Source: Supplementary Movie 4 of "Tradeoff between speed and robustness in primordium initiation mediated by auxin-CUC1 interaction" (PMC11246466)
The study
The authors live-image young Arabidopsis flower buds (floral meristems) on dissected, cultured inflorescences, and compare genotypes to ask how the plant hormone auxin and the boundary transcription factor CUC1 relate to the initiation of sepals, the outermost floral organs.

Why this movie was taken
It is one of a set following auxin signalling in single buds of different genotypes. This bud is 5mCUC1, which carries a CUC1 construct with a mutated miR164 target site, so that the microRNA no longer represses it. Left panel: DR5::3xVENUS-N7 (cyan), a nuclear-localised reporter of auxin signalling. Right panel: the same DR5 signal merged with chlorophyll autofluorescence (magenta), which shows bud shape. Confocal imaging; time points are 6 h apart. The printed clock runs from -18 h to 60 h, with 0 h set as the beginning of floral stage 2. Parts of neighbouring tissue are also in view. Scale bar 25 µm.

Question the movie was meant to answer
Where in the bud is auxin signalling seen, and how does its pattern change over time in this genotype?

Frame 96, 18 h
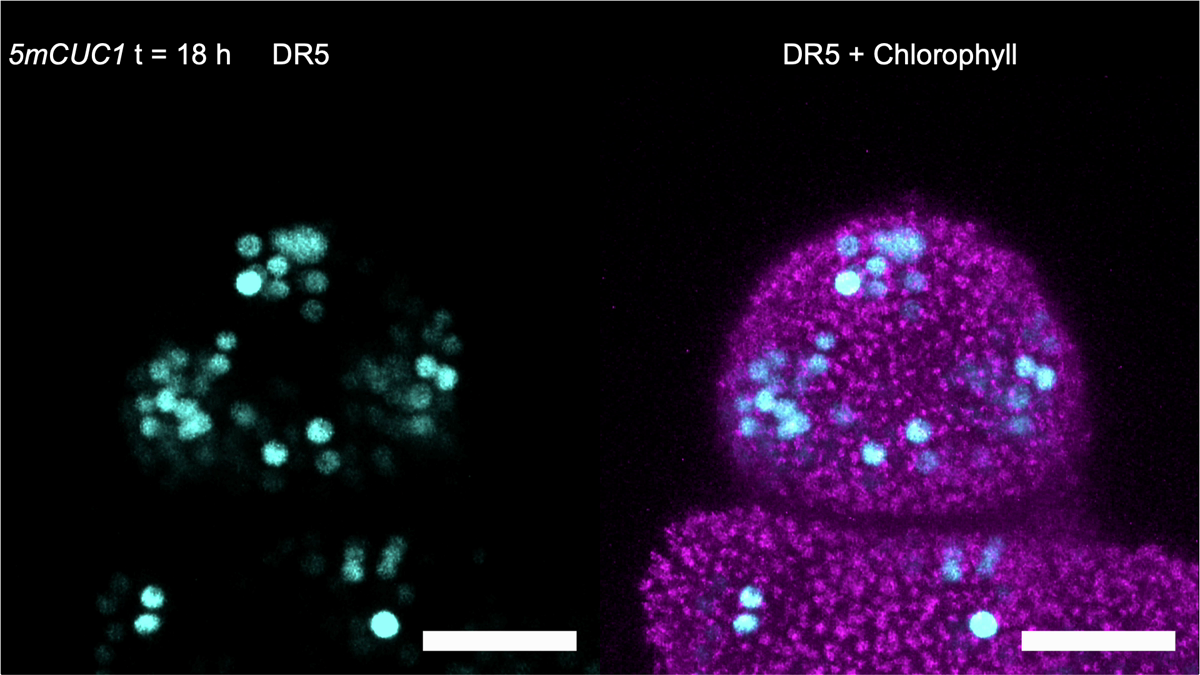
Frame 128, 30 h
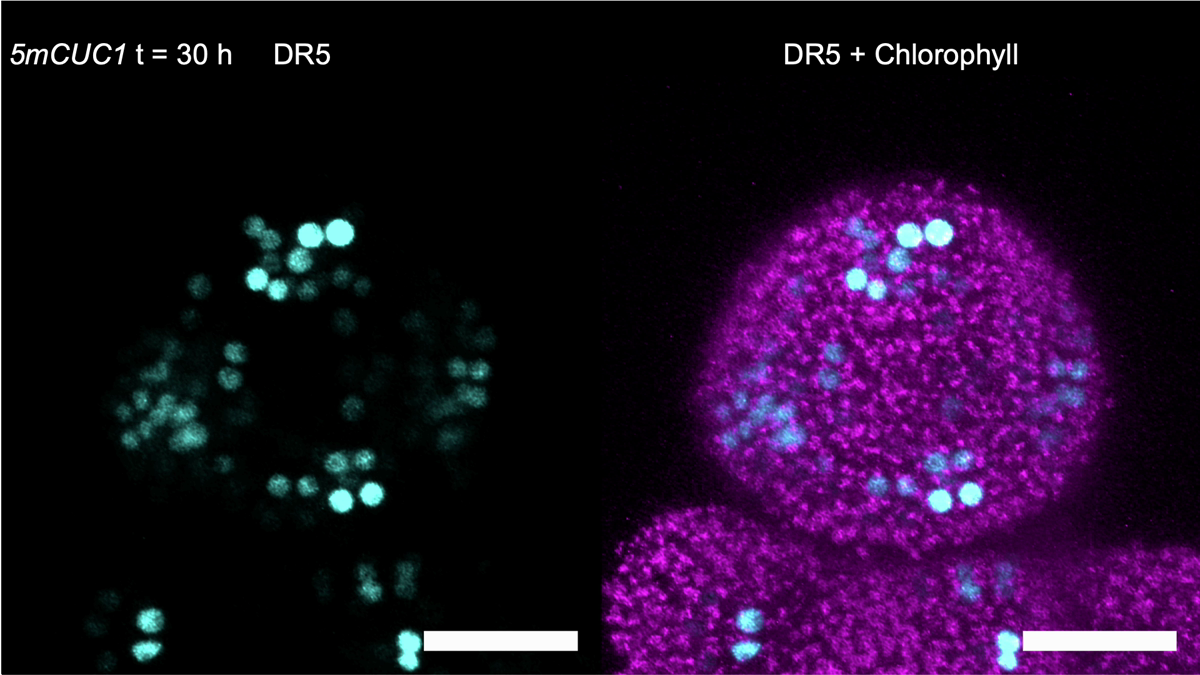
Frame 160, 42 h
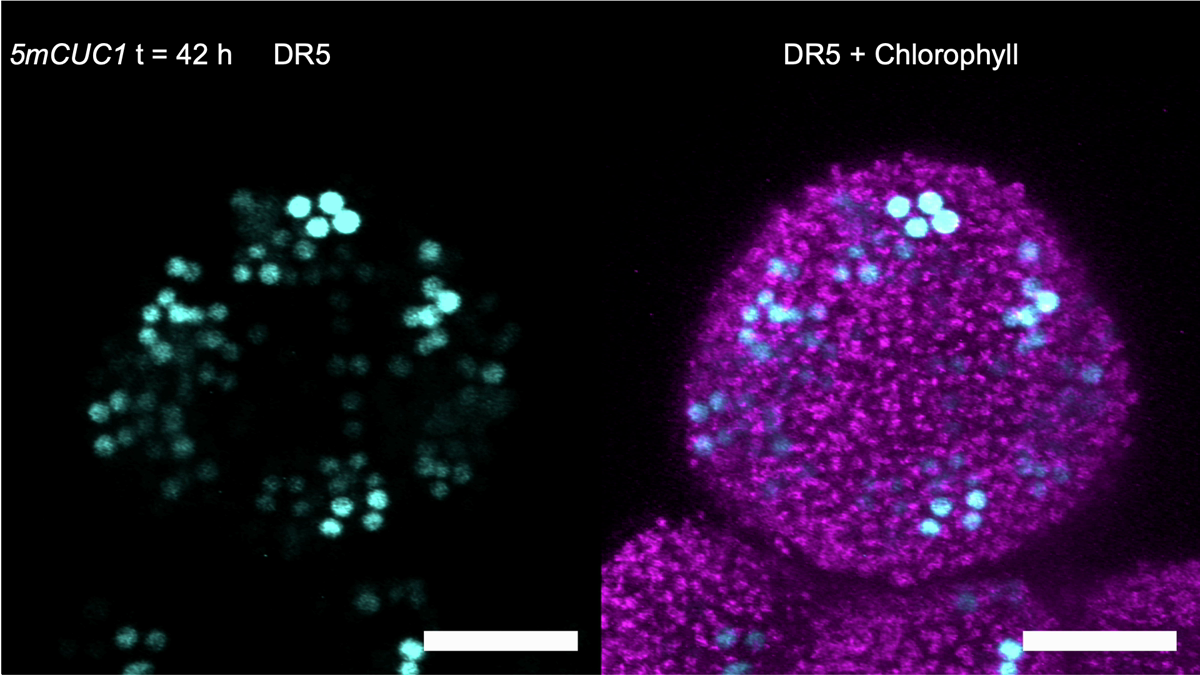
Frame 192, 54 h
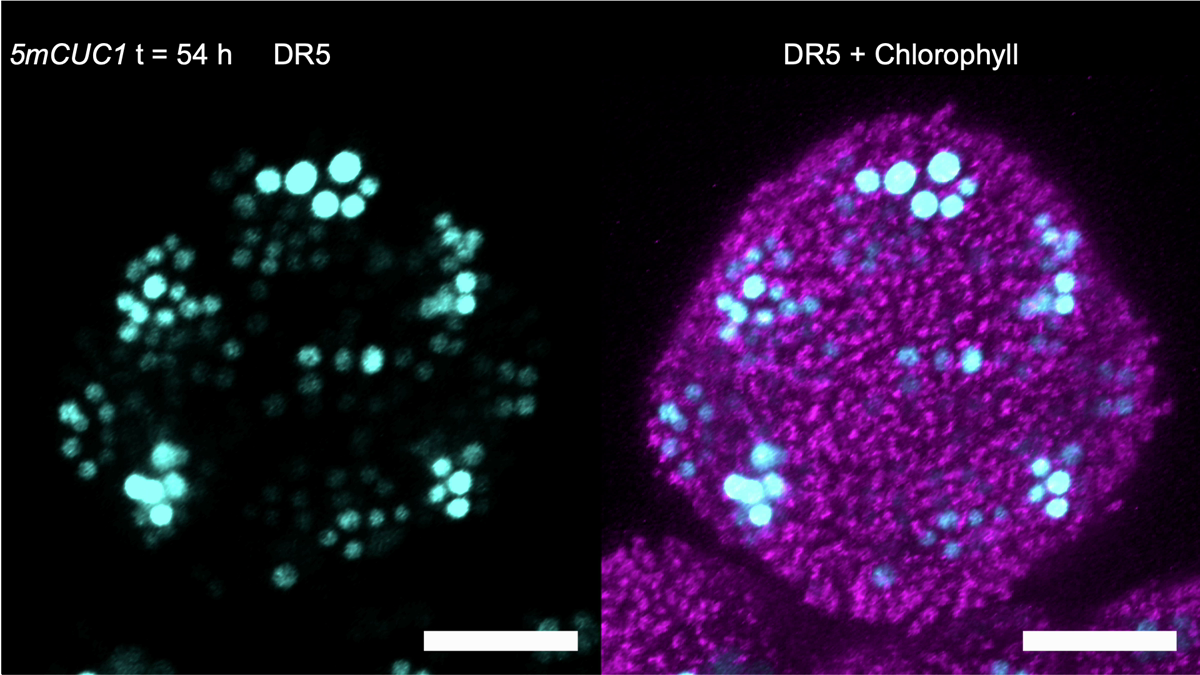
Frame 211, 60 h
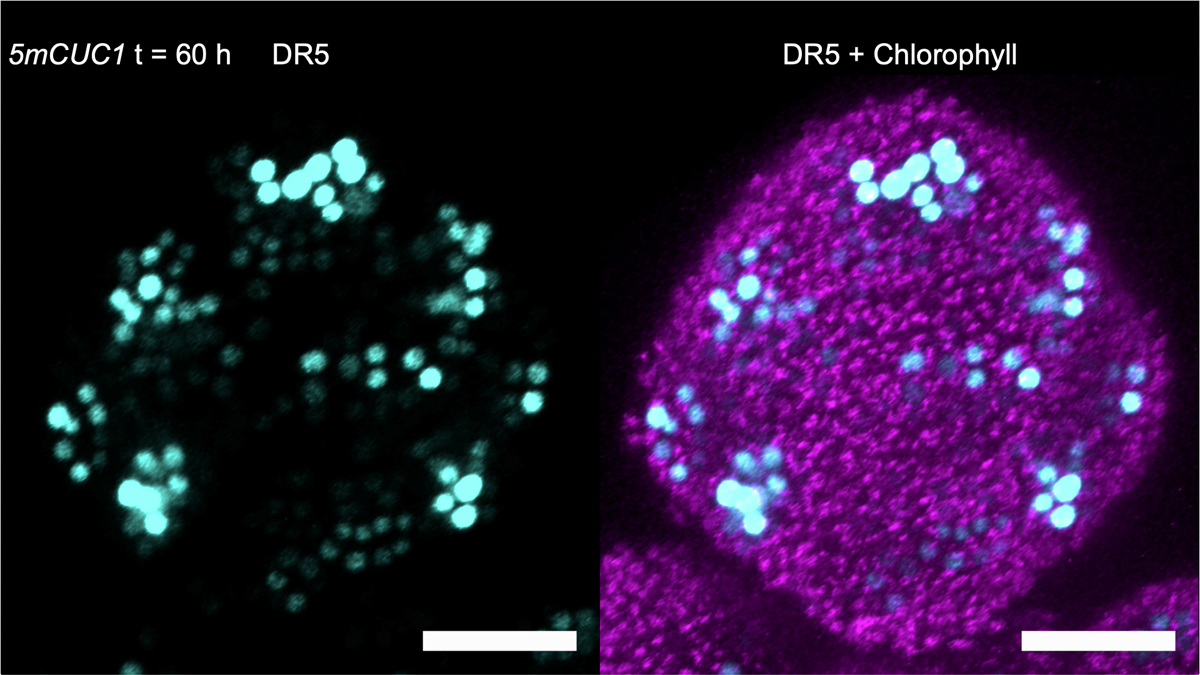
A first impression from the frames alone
Four extra DR5 sites are inserted between the original four, in mirror-image pairs and from far rim to near rim. Seen: at 36 h one far gap holds a few weak nuclei. By 42 h both gaps beside the far rim carry bright clusters, and by 48 h both gaps beside the near rim do too. Each pair appears in the same 6 h step on the two sides of the bud, and the eight sites persist to 60 h. Tissue below dims at the onset, which argues against a gain change. According to the notes, the study's wild-type bud keeps these gaps nearly silent. Inference: excess CUC1 does not simply scatter auxin response. It may add a second, ordered round of maxima along the same far-to-near order in which the first rim sites arose, perhaps by redirecting PIN1 into inter-sepal cells. Precocious or displaced petal sites are the main alternative.

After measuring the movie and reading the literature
Extra auxin sites between sepals, already reported
In the one filmed flower bud with excess CUC1, four extra spots of auxin response light up between the four normal sepal sites, the two far ones about six hours before the two near ones; the paper already marks and plots these spots in this same bud, and none of six other buds it shows follows the same order.

The wider claim, an ordered second round of auxin sites, needed the same order in other 5mCUC1 buds. It was not found: 0 of 6 other series in Supplementary Fig. 5 shows far-then-near mirror pairs, and three arrow new maxima on the near side. Those panels were chosen to show other behaviour and are sampled every 6-24 h, so they do not give a frequency. PIN1 polarity and organ identity cannot be tested here.

What is seen is sound. A young Arabidopsis flower sets up four auxin-response sites, one per sepal. In this one bud, where CUC1 escapes microRNA control, four more appear between them. The movie is 14 stills, so the finding rests on five time points. Both far gaps hold weak nuclei at 36 h, not one as first described, and rise about fivefold by 42 h. The near gaps are faint at 42 h, more so on the left, and strong by 48 h. All four persist to 60 h. The far lead holds at every threshold tried, and left and right sites are mirror images to within about six degrees. Gain does not explain it: the inner site and tissue below fade while the gaps brighten.

In the four other DR5 movies, WT and cuc1 keep the gaps at or near zero late on, the WT bud at similar width. The drmy1 bud has irregular extra sites, and drmy1 cuc1 at most a weak patch.

The paper reports this. Its text says some 5mCUC1 buds form four maxima 'followed by additional ones in between', citing this movie. Figure 4f arrows both far gaps at 36 h and all four at 54 h in this same bud, and Figure 4k plots two tracks about a step before the other two. I found no words for pairing or order, which is all that is left as new. One result favours a milder version: by eye the 29-bud average is higher in far gaps than near gaps. Against a repeat of the first round, lateral sites came first here.

What the clusters become is open. Petal sites also alternate with sepals at stage 4, and the same construct in Cardamine gives auxin foci in all four inter-sepal boundaries with more petals. In mock-treated 5mCUC1, most buds still made four primordia, so extra maxima need not become organs. PIN1 involvement is the paper's inference from cuc1 and modelling.

Verdict: a correct observation, already marked and plotted for this bud; its order rests on n = 1.

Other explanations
1. Precocious or intensified petal sites (about 30% as the identity of the clusters). For: diagonal position; wild-type Arabidopsis stage 4 has four auxin sites alternating with sepals (PMC3264561); Cardamine 5mCUC1 consistently has DR5 foci in all four inter-sepal boundaries and more petals (PMC12451245); in Fig. 2b petals sit between sepals in 5mCUC1. Against: Arabidopsis petal maxima are described as lying on the floral meristem, whereas these lie at about 0.65-0.8 of the measurable rim radius, like the sepal sites; but depth is unknown, so this is inconclusive. In Fig. 5 the authors say sepals and petals were hard to distinguish.
2. Splitting or spreading of the broad lateral bands (about 15%). For: gap sites are nearer the laterals, and the left lateral band overlapped the near-left gap at 18-30 h (140, 114, 88). Against: that gap fell to 43-55 before rising, and both far gaps were nearly empty at 24-30 h.
3. The tidy pairing and order are chance or coarse sampling in one bud (about 65%, concerning the order only). For: 0 of 6 other series; near right faintly lit at 42 h. Against: far bias in the 29-bud average.
4. Gain, focus or splice artefact (under 3%): the inner site dims while gaps brighten. A change of view as the bud opens could shift apparent near-side onset; not excluded.

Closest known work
PMC11246466 (source; opened): nearest; same bud, same sites, marked and plotted. Left as new: only the wording that pairs are mirror images and far precedes near.
PMC12451245 (opened, passages): same 5mCUC1 construct in Cardamine hirsuta, discrete DR5 foci in all four inter-sepal boundaries at stage 4 and more petals; differs in species, stage and petal reading.
PMC3264561 (opened, passages): wild-type Arabidopsis DR5 and model; stage 4 auxin sites alternate with sepals; no CUC1 change.
PMC5608315 (opened, passages): miR164-resistant cuc1-1D raises sepal and petal number (about 5 and 5); no auxin imaging.
PMC4071828 (search result only, not opened).

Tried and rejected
Gain change: rejected. Threshold dependence of the order: the far lead survives thresholds 10-80. Stage mismatch with WT: WT gaps empty at similar bud width; widths are automatic and some, such as drmy1 cuc1 at 24-36 h, are contaminated by a neighbour. Rim radius as a sepal/petal test: inconclusive, neighbouring tissue corrupts the near-side rim and projection hides depth. 'Only one far gap at 36 h': rejected. Order repeating in other buds: 0 of 6.

